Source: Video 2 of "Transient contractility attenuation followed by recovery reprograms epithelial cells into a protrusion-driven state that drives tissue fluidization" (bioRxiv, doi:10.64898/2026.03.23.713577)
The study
The authors treat MDCK (canine kidney epithelial) cells for 16 h with blebbistatin, a myosin II inhibitor, or with DMSO as control, wash the drug out, allow 4 h of recovery and reseed the cells. They then compare shape, mechanics, signalling and movement of the two populations.

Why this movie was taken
It belongs to the monolayer expansion assay. Confluent sheets grown in a culture insert are released by removing the insert, so they face cell-free space (black, right). Top: DMSO washout; bottom: blebbistatin washout. Cells express EKAREV-NLS, a nuclear FRET biosensor of ERK activity, so the coloured spots are nuclei. Hue shows the FRET/CFP ratio (ERK activity); brightness shows FRET-channel intensity. The colour scale is not in the frames; warmer hues conventionally mean higher activity, but the text does not state this. Confocal imaging, 20× objective, one frame per 5 min; printed clock 0 to 990 min, with 0 presumably about the time of release. Scale bar 100 µm.

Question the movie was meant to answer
How is ERK activity distributed in space and time in a sheet after release, and does this differ between the two treatments?

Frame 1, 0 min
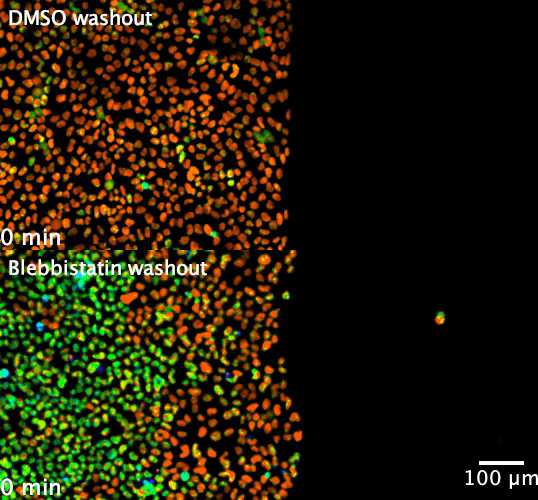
MDCK cells form a cohesive epithelium in which cadherin junctions couple each cell's actomyosin cortex to its neighbours'. Once a sheet has a free edge, its margin cells normally crawl outward and pull on those behind. In earlier MDCK work, stretch activated ERK through EGFR signalling, and ERK then promoted contraction that stretched the next cell back, so activity waves ran from the edge inward and oriented migration toward the gap. The nuclear EKAREV sensor reports the balance between ERK and opposing phosphatases in each cell. The experiment asks whether a past, washed-out block of myosin II alters this signalling.

At the start, before any visible advance, the two sheets already differ. Assuming the conventional scale, ERK activity is high in nearly all control cells, from margin to interior, with only scattered low cells and no gradient. In the blebbistatin-washout sheet, ERK is high mostly in a band some 200–300 µm deep behind the margin and much lower in the interior, where nuclei are smaller and more tightly packed. Crowding probably suppresses ERK there, as in other dense epithelia, so local density could explain this pattern as well as a lasting drug effect. A single frame cannot show whether the band is a travelling wave.

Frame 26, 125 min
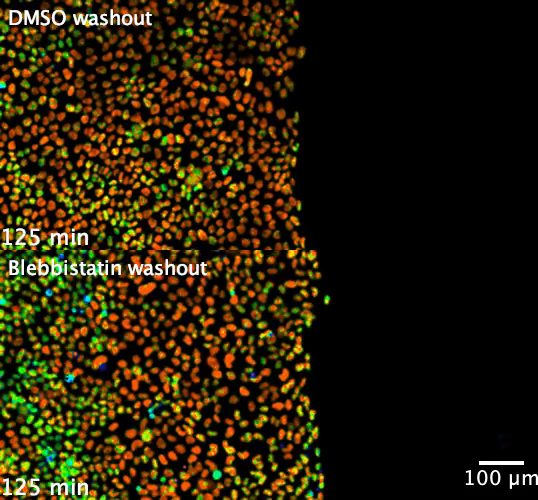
Within minutes, ERK falls across most of the control sheet, almost synchronously. By 25–40 min most nuclei are low, while the outermost rows stay higher; activity then returns, broadly by 85 min. The initial high state was therefore transient, not a steady baseline. It was probably a shared response to insert removal or fresh medium (a similar assay changes medium at release [PMC8548211]), ended by feedback and phosphatases. Recovery is patchy, appearing deep inside as well as near the margin, so it is not a clean wave from the edge.

The blebbistatin-washout sheet shows no such dip; its deep cells instead rise briefly at about 25–45 min and fall back. Its active zone then extends inward by about 135 µm, roughly 1 µm/min, while many margin cells fall to intermediate or low ERK. A front of movement keeps pace: cells outside it advance at about 0.5 µm/min and the deepest hardly move. ERK therefore switches on where moving cells pull away from still ones, so stretch is the likely trigger. This sheet's margin advances about 60 µm, against some 20 µm in the control. Whether ERK drives that lead is untested here.

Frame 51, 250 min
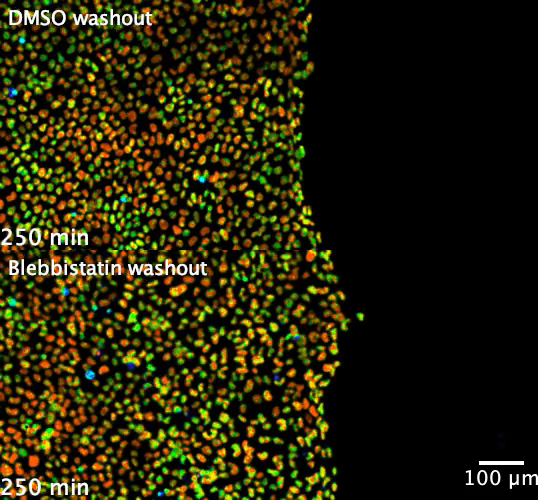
In the blebbistatin-washout sheet, ERK activity passes through the tissue as an inward-moving front, together with the onset of movement, and the cells it leaves behind switch off. At 125 min the deepest cells were still low and nearly motionless. They then start moving and activate in sequence away from the margin, reaching about 0.4 µm/min, and by about 210–230 min most are high, so the front covers roughly 200 µm at 2–2.5 µm/min. Cells that were high at 125 min fall to mixed, intermediate levels, first nearest the margin, and slow from about 0.6 to 0.35–0.45 µm/min. Mobilisation, stretch and ERK thus travel as one event; in other MDCK sheets, velocity waves also run backward from a freed margin [PMC5990758]. This fits a relay with feedback shut-off better than a fixed density pattern. Nuclei there also look smaller once ERK falls.

Control cells drift from mostly high to a patchwork, with a low cluster in the interior and a largely low margin row, but no clear travelling front. Both sheets creep outward, the blebbistatin-washout margin by about 25–80 µm with a bulge forming, the control by about 15–30 µm.

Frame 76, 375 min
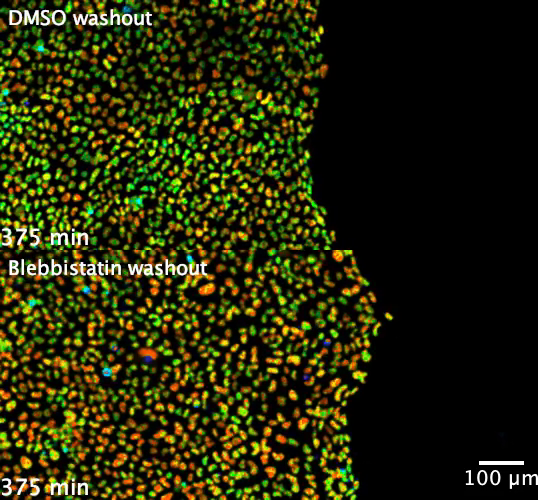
The blebbistatin-washout sheet settles into broad, intermediate ERK activity after its front has passed. The deepest cells, reached last, fall from mostly high to mixed by about 310 min, and the rest of the sheet stays near the same middle level, with small patches switching on and off and the outer rows toward the lower end low again from about 310 min. No second front crosses the sheet, so a wave followed by sustained, patchy activity describes it better than a repeated cycle. The margin advances about 50–70 µm, fastest at the bulge, whose lead cell stays just ahead; deep cells advance about 40 µm, so the sheet keeps stretching. Widely spaced nuclei behind the bulge agree, and this may help hold ERK up.

Control cells instead drift toward low ERK: a low patch deep in the sheet is clear by 310 min, and by 375 min low cells extend toward the margin, with nuclei closely packed. Mid-sheet cells advance up to 40–48 µm, but the margin only 15–30 µm, so the interior is being pushed together behind a slow edge. That compression may keep ERK down, although cause and effect remain unresolved.

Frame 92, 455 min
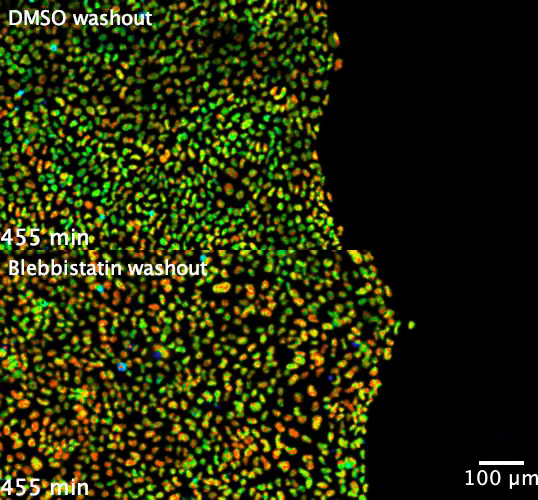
In the control sheet, interior ERK keeps falling while some margin cells switch on. By 455 min most interior cells are low, but by about 430 min the formerly low cells along the indented and lower margin include many active ones. This could be the start of an edge-derived wave, although it has not clearly moved inward. Interior cells advance about 18–29 µm, as much as the margin (roughly 20–30 µm). The sheet is therefore translating without net stretch, which probably helps keep ERK low.

In the blebbistatin-washout sheet, deep cells toward the lower end become more active from about 415 min, mid-sheet cells stay at intermediate levels and the deep upper cells turn lower. These are local changes of modest size that no front links, so they are poor evidence for a second wave. Deep cells advance about 22 µm, mid-sheet cells 28–37 µm and the bulge about 45 µm, so this sheet stretches while its ERK stays up, unlike the control. The lead cell moves about 50 µm with only low-to-intermediate ERK, so its advance does not require sustained high activity.

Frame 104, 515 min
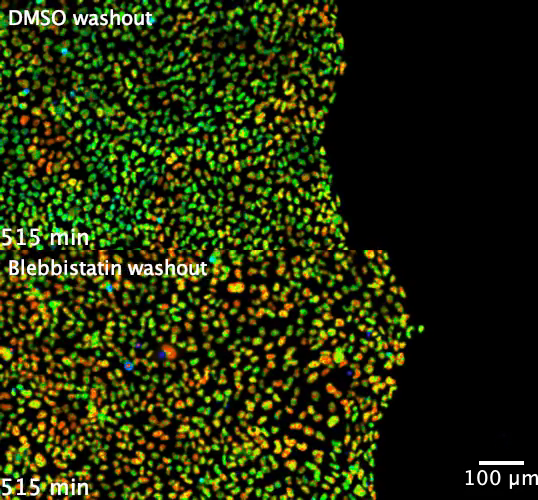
The control sheet sends its first discernible ERK crest inward. From about 480 min an active cluster some 230 µm from the deep edge of view shifts deeper by over 100 µm by 515 min, at roughly 3–3.5 µm/min, while its cells move slowly the other way, so the signal is being relayed. Most other interior cells remain low, and a modestly active zone persists behind the margin. Control margin and interior cells both advance about 10–20 µm, with little sheet-wide stretching.

The blebbistatin-washout sheet keeps stretching, because its cells advance faster the nearer they are to the gap: deep cells about 15–17 µm, mid-sheet 18–28 µm and the margin 28–36 µm. The lower mid-sheet fades to intermediate ERK while some deep upper cells rise from about 485 min, but the pattern is otherwise carried outward with the cells and no wave crosses it.

Two unusually large, diffuse spots reach high ratios, and one falls by 515 min. These may be mitotic cells spilling the nuclear sensor; EKAREV also responds to CDK1, its ratio rising in mitosis even without MEK activity [PMC8548211], so they should not be counted as ERK signalling.

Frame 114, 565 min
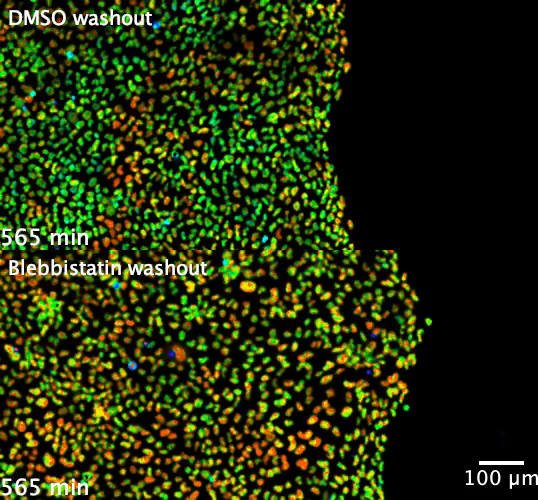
A stronger ERK crest follows in the control sheet. At about 525 min a compact group of mid-sheet cells switches on. Over the next 40 min active cells appear progressively deeper, shifting the crest inward by about 80–100 µm (roughly 2 µm/min), while cells between it and the margin fall low. The earlier crest shifts deeper and fades at the edge of view. Tissue moves the opposite way, margin and interior both advancing about 5–15 µm, so a relay carries the signal, not migrating active cells. Cells with high ERK move outward about twice as fast as low ones (0.30 against 0.13 µm/min). Waves therefore do not require sheet-wide stretching; this speed difference itself stretches and squeezes the cells locally.

In the blebbistatin-washout sheet, bulge and upper cells fall to intermediate or low ERK. Lower down, cells 100–250 µm behind the margin become highly active, a local pulse rather than a wave, because no front continues from it. The margin gains about 20–25 µm and deep cells 11–13 µm.

The diffuse mid-sheet spot persists without visible division, making mitosis less certain; extrusion is possible.

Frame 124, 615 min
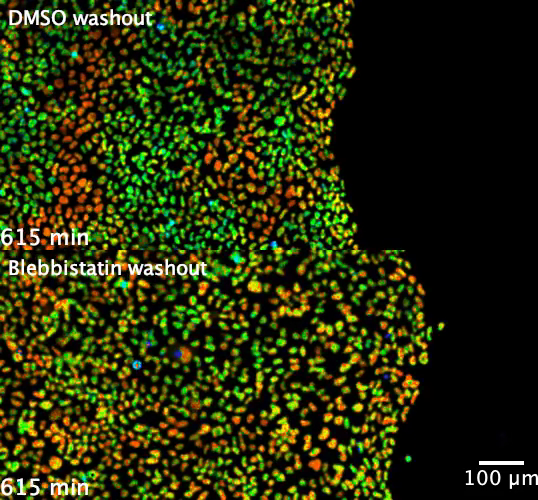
The control sheet now carries two successive strong ERK waves. The first crest moves another 120–130 µm inward (about 2.5 µm/min), and the cells it leaves fall low. Tissue it crosses deep in the sheet was last active just under 2 h earlier, when the faint forerunner passed, which leaves cells time to recover from feedback inhibition. From about 590 min a second crest gathers roughly 150–200 µm behind the margin and also shifts inward, trailing the first by some 350–400 µm. Nuclei in the crests look larger and less crowded than in the low zone between them, and cells with high ERK move about twice as fast (0.36 against 0.17 µm/min). This supports local stretch as the carrier, although the margin (about 10 µm) does not outpace the interior.

In the blebbistatin-washout sheet, cells around the bulge regain ERK activity from about 580 min as the lower active zone breaks into a mix, so neighbourhoods change out of phase and no front runs inward. The margin advances 15–25 µm and deep cells about 10 µm, so this sheet keeps stretching. By about 595 min a compact, low-ratio cell slides along the lower margin, covering nearly 90 µm in 10 min: too fast for crawling, so probably loosely attached.

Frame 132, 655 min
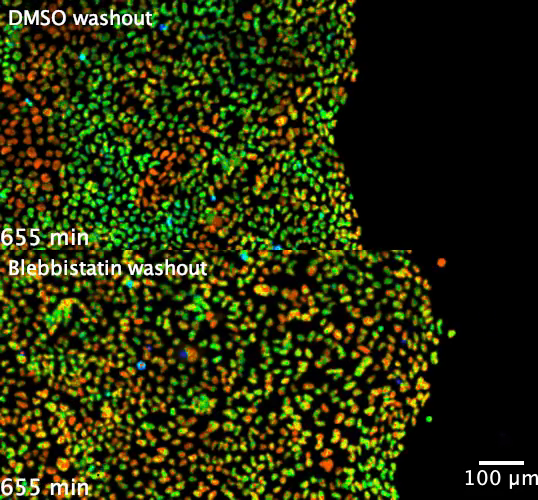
The two control waves keep running inward, which supports a self-sustaining relay. The first crest moves about 100 µm, reaching the deepest visible cells, while most cells it left fall low. The second moves about as far and breaks into clusters, some 300 µm behind. At about 2.5 µm/min, that spacing again means an interval of about 2 h. Interior cells move only about 5–14 µm the other way, and the margin about 9 µm, yet cells with high ERK still advance nearly twice as fast as low ones, so local stretch and contraction remain likelier than sheet-wide stretch. Patchy activity persists behind the indented margin, but no third crest is clear.

In the blebbistatin-washout sheet, cells some 100–150 µm behind the bulge gain ERK activity as many outermost cells turn intermediate, a local shift within a patchy mix rather than a travelling front. The bulge advances about 20–25 µm and deep cells 7–11 µm, so stretching continues there. The compact low-ratio cell slides back along the lower margin toward the bulge.

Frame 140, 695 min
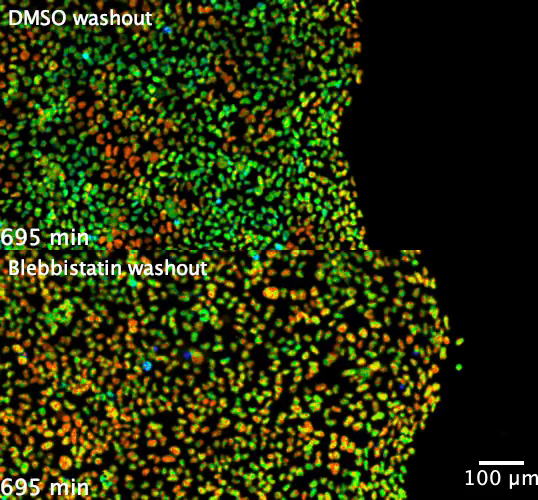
The control sheet is now firing a train of ERK waves. The deepest cells, which the first crest had reached, fall to mixed or low levels by about 690 min; that crest either died or passed out of view. The second crest moves inward another 80–120 µm (roughly 2–3 µm/min), leaving mostly low cells behind. The patchy activity behind the indented margin that I did not call a crest has now shifted inward by a similar distance, so it was probably a weak third one. It trails by about 280 µm, again suggesting waves about 2 h apart. Interior and margin cells both advance only about 2–13 µm.

In the blebbistatin-washout sheet, many deep cells toward the lower end regain ERK activity, as do cells below the bulge tip, but no single front links them. Deep cells move 6–11 µm, mid-sheet up to about 20 µm and the margin about 20 µm, so stretching continues. Stretch may therefore be holding ERK up at many sites, blurring any wave, though this movie cannot test that. The compact low-ratio cell covers over 100 µm along the edge from about 680 min and ends beside the lead cell at the bulge tip.

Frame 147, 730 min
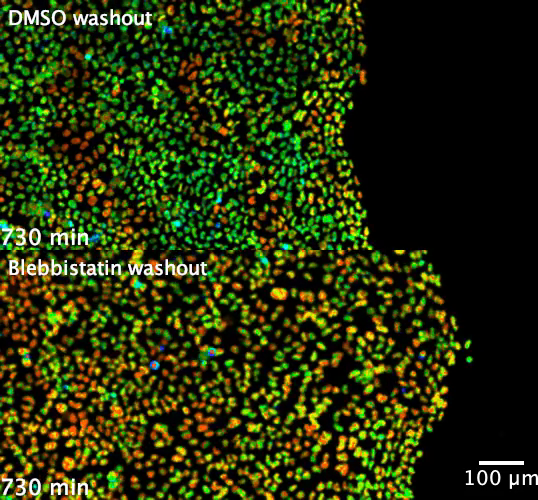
The control sheet keeps relaying ERK activity inward at a steady pace. The second crest moves another 80–100 µm toward the deepest cells, and the weak third one moves about as far (both roughly 2.5 µm/min), so that patchy activity was indeed a crest. Low cells lie between them, consistent with shut-off after each pulse. The second crest also thins to fewer active cells, so the relay may be losing strength with depth. A fourth pulse is forming: a small active group behind the lower margin shifts inward to some 200 µm from the edge, and a few cells behind the indented margin switch on. Interior cells move only about 2–9 µm and the margin about 8 µm, so crests travel while the tissue barely shifts.

In the blebbistatin-washout sheet, the deepest upper cells switch ERK on from about 710 min, while lower deep cells stay active and several bulge cells turn intermediate. No front links these changes. Deep cells advance about 8–12 µm and the margin 16–19 µm, so stretching continues, only slightly slower, with ERK still high; it remains a possible support for that activity.

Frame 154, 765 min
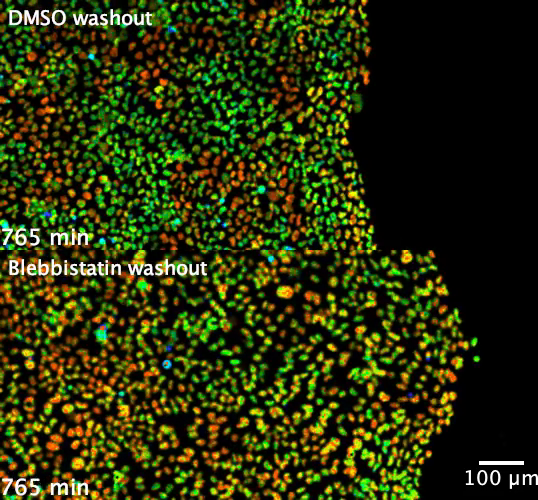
The control sheet launches a fourth ERK crest. The small group that had been moving in from the lower margin reaches roughly 200 µm behind it, widens abruptly into a broad cluster by about 740 min, and its inner edge then advances inward at roughly 2 µm/min. Near its centre, one bright nucleus rounds up and shifts to a very low ratio between 735 and 750 min. It may be a dying or extruding cell; in other epithelial cells, apoptosis triggers radial ERK waves in neighbours [PMC11308913]. Here activity was already approaching before the nucleus changed, so the dying cell may have widened the pulse but probably did not start it. A separate group behind the indented margin switches on by 765 min, some 290 µm behind the third crest, which keeps moving at about 2.4 µm/min. Tissue advances only about 4–12 µm.

In the blebbistatin-washout sheet, deep upper cells fall from high to mixed while deep cells lower down become more active, and several outer bulge cells rise as the central mid-sheet fades. No single front links these. Deepest cells advance about 7–10 µm and most cells nearer the margin 14–17 µm, so stretching is now confined to the deep tissue.

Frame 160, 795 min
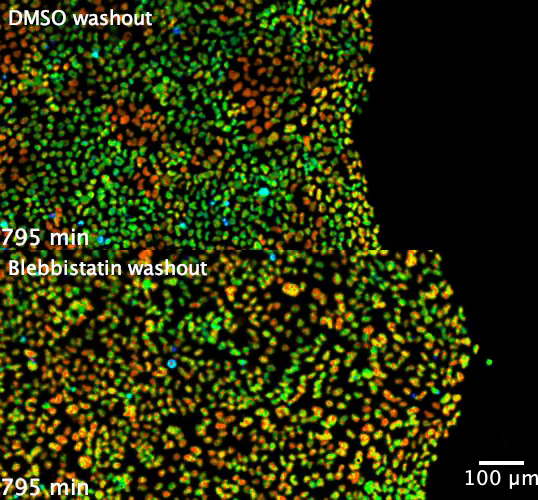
In the control sheet, the ERK pulse around the low-ratio nucleus breaks up as it moves on. Cells at its centre fall low between about 770 and 785 min, while active cells remain on its inner side, now some 70 µm deeper (about 2.4 µm/min), and others appear nearer the margin. Activity on both sides of a low centre could reflect spread from a local trigger such as a dying cell, but a pulse arriving from the margin and leaving refractory cells behind would look similar on the inner side. The group behind the indented margin grows and moves about 65 µm inward, its nuclei large and widely spaced, roughly 270 µm behind the third crest. Tissue advances only 4–10 µm.

In the blebbistatin-washout sheet, many lower deep cells fall from high to intermediate ERK, while patches in the mid-sheet and behind the lower bulge rise, without a common front. The deepest cells advance about 6–10 µm and the rest 12–16 µm, so stretching continues mainly in the deep tissue. The compact low-ratio cell, not the original leader, moves nearly 30 µm ahead of the bulge; since it drifted there along the edge, it is not pulling the sheet. A diffuse low-ratio spot deep inside vanishes by 775 min without an evident ERK ring.

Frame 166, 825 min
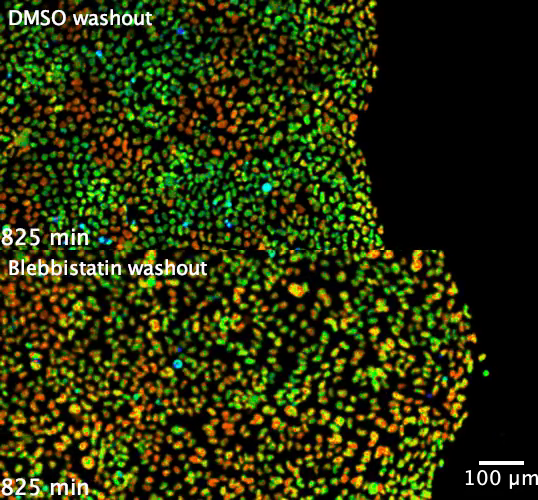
The control sheet keeps relaying ERK activity inward. The active group behind the indented margin moves deeper by about 80 µm (roughly 2.5 µm/min), followed by lower cells, so it is part of the fourth crest. The third moves about as far and remains some 200–250 µm ahead. The deepest upper cells, reached earlier by the second crest, fall low, while the deepest lower cells become active. Tissue advances only about 3–9 µm toward the gap, cells with high ERK again moving about twice as fast as low ones. No ring persists around the low-ratio nucleus: the cells there stay mostly low, with one small active cluster on the margin side. This weighs further against a relay started by that cell. The nucleus also remains in place, so extrusion is unconfirmed.

In the blebbistatin-washout sheet, deep upper cells switch ERK on from about 810 min, without a clear front leading to them. The margin and traceable interior advance about 8–18 µm. The compact low-ratio cell slides along the edge while the original lead cell closes in on it, its ERK rising only briefly.

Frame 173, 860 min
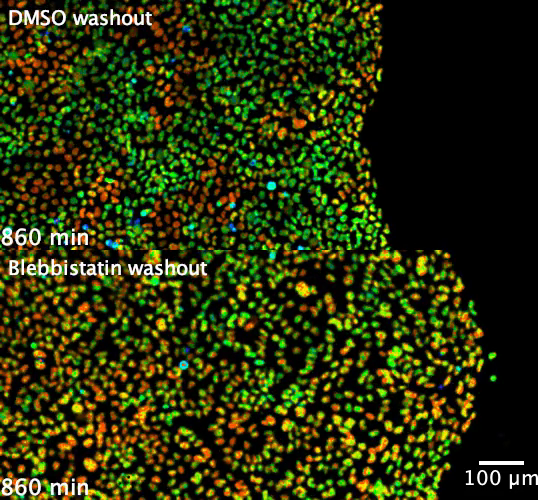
The control sheet starts a fifth ERK crest while earlier ones keep moving inward. Cells some 150 µm behind the indented margin switch on at about 850 min, roughly 85 min after the fourth crest began nearby, so this region probably refires once feedback inhibition fades. The third and fourth crests move deeper by about 80–95 µm (2–3 µm/min), leaving mostly low cells. From about 840–850 min, a broad lower mid-sheet group activates on the inner side of the low-ratio nucleus, as the small cluster on its margin side fades. This one-sided pattern fits a passing inward pulse better than a signal radiating from that nucleus. Tissue advances only about 3–11 µm.

In the blebbistatin-washout sheet, lower deep cells regain high ERK as some deep upper cells turn mixed, again without a linking front. Deepest cells gain about 7–10 µm, mid-sheet cells 13–16 µm and the bulge 18–21 µm, so the sheet is still stretching. The original lead cell advances with low ERK by the end, so this short advance needs no sustained ERK activity; the compact cell beside it moves mainly along the edge.

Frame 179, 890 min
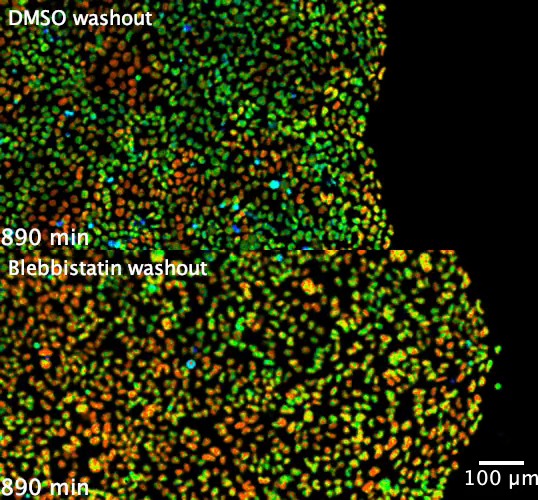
The control sheet keeps relaying ERK activity, but its crests differ in how well they hold together. The third fades at the deep upper edge, leaving mostly low cells. The fourth moves roughly 90–110 µm deeper (3–3.5 µm/min) and condenses from a loose band into a compact cluster of large, widely spaced nuclei, again consistent with local stretch. The fifth advances obliquely: cells behind the indented margin switch off from about 870 min as cells beside the low-ratio nucleus, lower in the sheet and somewhat deeper, switch on. Waves therefore need not run straight back from the nearest edge, perhaps because recovered neighbours are unevenly distributed. Tissue advances only about 3–8 µm.

In the blebbistatin-washout sheet, deep upper cells regain ERK activity, most clearly from about 885 min, while lower deep cells become more mixed; no front links them. Deep cells gain about 10–12 µm and the margin about 18 µm. The lead cell and the compact low-ratio cell separate from about 50 to 85 µm apart, mostly because the compact one slides along the edge, so it is not pulling the sheet outward.

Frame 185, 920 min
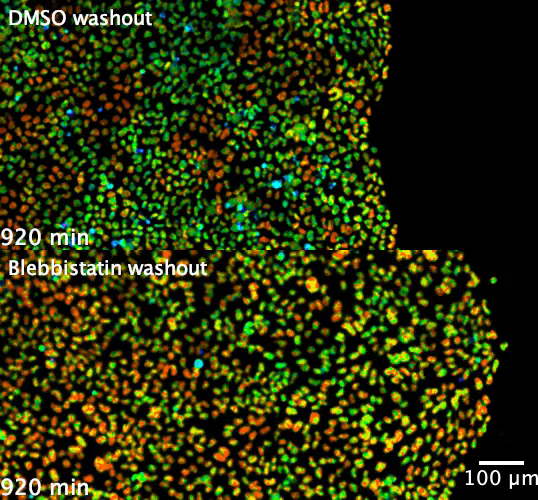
The control sheet keeps relaying ERK activity inward and fires a new crest in a different part of the tissue. From about 905 min, cells roughly 120–300 µm behind the upper margin switch on, probably a sixth crest. The fourth moves about 50–80 µm deeper and loosens from its compact cluster. The fifth's active group moves about 100 µm inward, past the low-ratio nucleus, and most of the lower mid-sheet falls low behind it. Tissue advances only about 4–9 µm.

In the blebbistatin-washout sheet, ERK stays high in much of the deep tissue and near the lower bulge, with no front linking them; margin and interior both gain about 11–16 µm.

The compact low-ratio cell at its edge races along the curved margin, covering over 200 µm while the lead cell advances about 13 µm. At 8 µm/min or more, far faster than MDCK crawling usually is, it is probably loosely attached and drifting, as its earlier sliding suggested. Its motion therefore says nothing about ERK and leader-cell migration.

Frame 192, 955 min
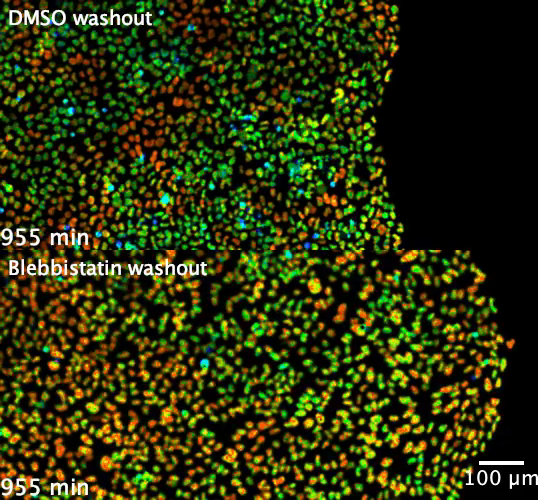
The control sheet keeps relaying ERK activity inward through several crests at once. The fifth crest's active group moves about 90–110 µm deeper (roughly 3 µm/min), obliquely toward the upper side, and the sixth about as far, leaving mostly low cells behind its upper part. The fourth breaks into small clusters, while deep lower cells fall low, so these waves fade with depth. From about 930 min, cells some 100–200 µm behind the lower margin switch on, perhaps a seventh crest. The margin advances about 9–15 µm.

The bright low-ratio body starts sliding inward at about 940 min, covering over 200 µm by 955 min, faster than cells crawl. It was therefore probably an extruded cell resting on the sheet, which revises my doubt about extrusion, though not whether it triggered ERK.

In the blebbistatin-washout sheet, the racing edge cell leaves view by 930 min, which fits drifting. The remaining lead cell switches ERK on around 950 min after advancing while low. Deep ERK stays high without a front; margin and interior gain about 11–18 µm.

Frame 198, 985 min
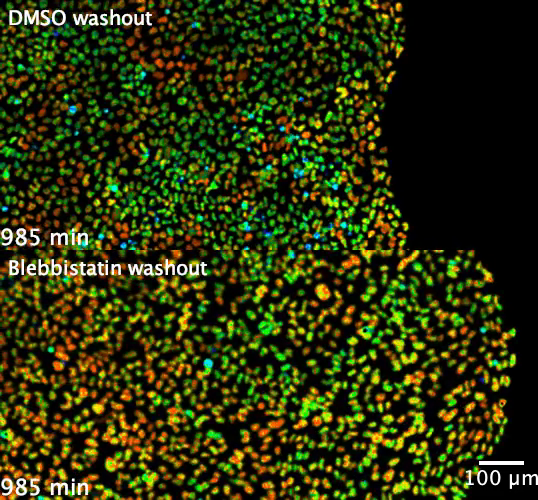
The control sheet keeps relaying ERK activity inward while older pulses die out. The sixth crest moves another 70–90 µm deeper (about 2.5–3 µm/min), leaving mostly low cells behind it. The fifth crest's compact group thins to scattered cells, another sign that waves weaken with depth. The active cells near the lower margin, my possible seventh crest, dim as a group some 200 µm behind the indented margin switches on. This may be that crest travelling obliquely, or a separate start; many margin cells also rise. Tissue advances only about 5–10 µm. The low-ratio body slides away and is lost from view by about 970 min, which fits a loose extruded cell.

In the blebbistatin-washout sheet, the lead cell's ERK falls after about 20 min, a brief pulse, as neighbouring margin cells catch up with it. The margin gains about 14–20 µm against 9–12 µm deep inside, so slow stretching continues. Deep upper cells turn more mixed while lower ones stay high, still without a shared front.

